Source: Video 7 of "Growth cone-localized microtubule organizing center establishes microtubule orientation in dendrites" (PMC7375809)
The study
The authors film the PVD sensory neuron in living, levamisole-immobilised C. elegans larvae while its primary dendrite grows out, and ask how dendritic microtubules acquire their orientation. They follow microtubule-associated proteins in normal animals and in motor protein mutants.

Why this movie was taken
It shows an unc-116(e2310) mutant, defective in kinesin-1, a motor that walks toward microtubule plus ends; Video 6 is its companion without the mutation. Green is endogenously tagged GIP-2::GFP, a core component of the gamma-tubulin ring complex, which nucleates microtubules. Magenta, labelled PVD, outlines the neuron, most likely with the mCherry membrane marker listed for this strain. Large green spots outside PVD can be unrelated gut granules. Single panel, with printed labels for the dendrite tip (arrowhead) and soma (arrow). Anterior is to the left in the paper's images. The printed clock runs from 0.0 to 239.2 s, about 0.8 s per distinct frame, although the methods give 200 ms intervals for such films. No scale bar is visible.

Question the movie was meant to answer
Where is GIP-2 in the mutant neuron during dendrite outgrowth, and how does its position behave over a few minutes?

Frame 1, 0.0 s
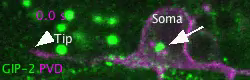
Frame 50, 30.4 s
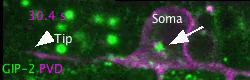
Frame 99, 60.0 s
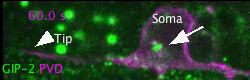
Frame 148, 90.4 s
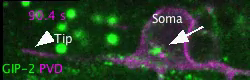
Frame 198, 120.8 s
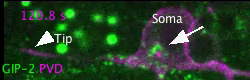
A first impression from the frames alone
The retained GIP-2 cluster may sit in a tilted sandwich between two membrane compartments, with the patch seen depending on focal plane. Seen: at 0-60 s patches lie on opposite sides of the cluster, anterior-dorsal and posterior-ventral. In the plane where the dendrite shaft is sharp (about 167-205 s) the anterior-dorsal patch dominates. When the gut granules are sharp (about 144-164 s and 227-239 s) mainly the ventral or posterior-ventral patch is seen. At 212-218 s both are visible. Inference: the 'changing sides' in the notes may be largely optical. One fixed arrangement, with GIP-2 between two compartments at different depths, would explain most of it. Such geometry would fit a perinuclear endosome or Golgi hub holding nucleation complexes when kinesin-1 is impaired. Proximity does not prove attachment.

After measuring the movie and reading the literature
Membrane patches beside a stranded microtubule-nucleation hub
In one mutant worm neuron, the stranded microtubule-nucleating cluster lies between internal membrane patches; refocusing explains why one patch comes and goes, but not the other, and the cluster once slipped by about 0.4 micrometres between them, so focus and one rigid arrangement do not explain everything.

No z-stack, organelle marker or second cell is available, so what follows describes one neuron; organelle identity and attachment are untested.

In this kinesin-1 mutant the gamma-tubulin complex protein GIP-2 stays in the cell body. The first reader saw membrane-marker patches on either side of it and proposed one fixed, tilted sandwich seen through changing focus.

The patches are real. At 0-60 s one lies anterior-dorsal and one posterior-ventral; at 170-205 s the first dominates; at 229-239 s essentially only the second remains. Four of the five described epochs hold. At 145-165 s both patches are weak and equal, and at 213-226 s there is a third lobe.

Focus jumps near 167 s and returns near 227 s. The anterior-dorsal patch changes by +48 and -57, beyond every one of 185 overlapping windows elsewhere (largest 30). The posterior-ventral patch changes by only -9 and -6, well within its usual fluctuation. So focus gates one patch, in 2 of 2 steps, and not the other.

The rigid part is mixed. In its favour, the two patches kept a spacing of 1.33-1.63 um and nearly the same axis through the first 110 s. Against it, near 67-70 s GIP-2 slipped about 0.4 um relative to the pair, more than in any of 51 overlapping comparison windows (largest 0.28-0.31) and regardless of threshold. The patches shared part of the ventral motion, which allows partial linkage. Shaft contrast drifts in that period, so tilt is not excluded. The posterior-ventral patch also fades near 133 s without a focus step; its return near 207 s coincides with small changes elsewhere and is not counted.

The best reading is a steady membrane frame at several depths, within which GIP-2 can shift. Golgi or recycling endosome is plausible: RAB-11.1 gathers in somas of this mutant and Golgi stacks lie in the PVD soma. But the source shows weak cell-body overlap of GIP-2 and RAB-11.1 in one animal, and in the dynein-mutant Video 8 similar patches sit beside the nucleus without GIP-2. None of three opened movies can test repetition.

The paper reports the soma cluster and prints the patches in Fig 4G without comment. The nearest known geometry is gamma-tubulin at somatic Golgi rims in fly neurons (PMC7394546). What remains new is small: one focus-gated patch and one slip in one cell.

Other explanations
1. Wholly rigid tilted sandwich, all changes optical (15%). For: AD switches at 2 of 2 steps; AD-PV spacing and axis stay constant over 0-110 s. Against: PV switches at 0 of 2; one 0.4 um slip; PV fades near 133 s with no reference region above 1.3x; third lobe. Survives only if the complex tilts in depth unnoticed.
2. Patches change sides by movement alone (under 3%). For: PV changes and the slip occur without a step. Against: AD changes at both steps exceed every null window.
3. Unattached neighbours parked at the same perinuclear site (about 40%; compatible with the best explanation). For: the slip; Video 8 patches without GIP-2 (visual, one cell). Against: partly shared motion; in this cell nearly all interior peaks found lie within 9 px of GIP-2, though the search box was limited.
4. Display or compression artefact (about 5%). For: composite, saturated green, low resolution. Against: stable separate spots, and the patches are visible in Fig 4G stills.

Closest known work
PMC7375809 (source, opened): same GIP-2 cluster and RAB-11.1 cluster in unc-116 somas; does not describe flanking patches, depth or slip.
PMC7394546 (opened, passages): nearest geometry. Gamma-tubulin at rims of somatic cis-Golgi in fly sensory neurons, appearing lateral or ring-like by stack orientation. Differs: fly, fixed, identified Golgi, no kinesin-1 loss, no slip.
PMC9714909 (opened, passages): MTOC vesicles mislocalised to the PVD soma in ptrn-1/noca-2 mutants; no flanking geometry in passages read.
PMC6382012, PMC11128279: abstracts only.
Left as new: one cell's flanking patches, one of them focus-gated, and one slip.

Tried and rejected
Granule index as sole focus measure: saturated and blind to slow drift before 165 s; shaft contrast added. Angle-constrained tracking: unreliable where patches are faint; its mixed-sign correlations are reported but not used for attachment. Replaced by unconstrained tracking for 0-110 s. My earlier wording that the two patches moved in different directions was too strong: both moved ventrally and differed mainly along the anterior-posterior axis. My 'loose, mobile group' was narrowed because patch spacing and axis stayed steady. The 103 s cluster change (3.5x) is not counted as a slip: the tracker was not tested across it for GIP-2 displacement. The 207 s PV return is not counted as focus-free. Automated Video 8 measurement picked the ventral membrane in most epochs; visual reading only.

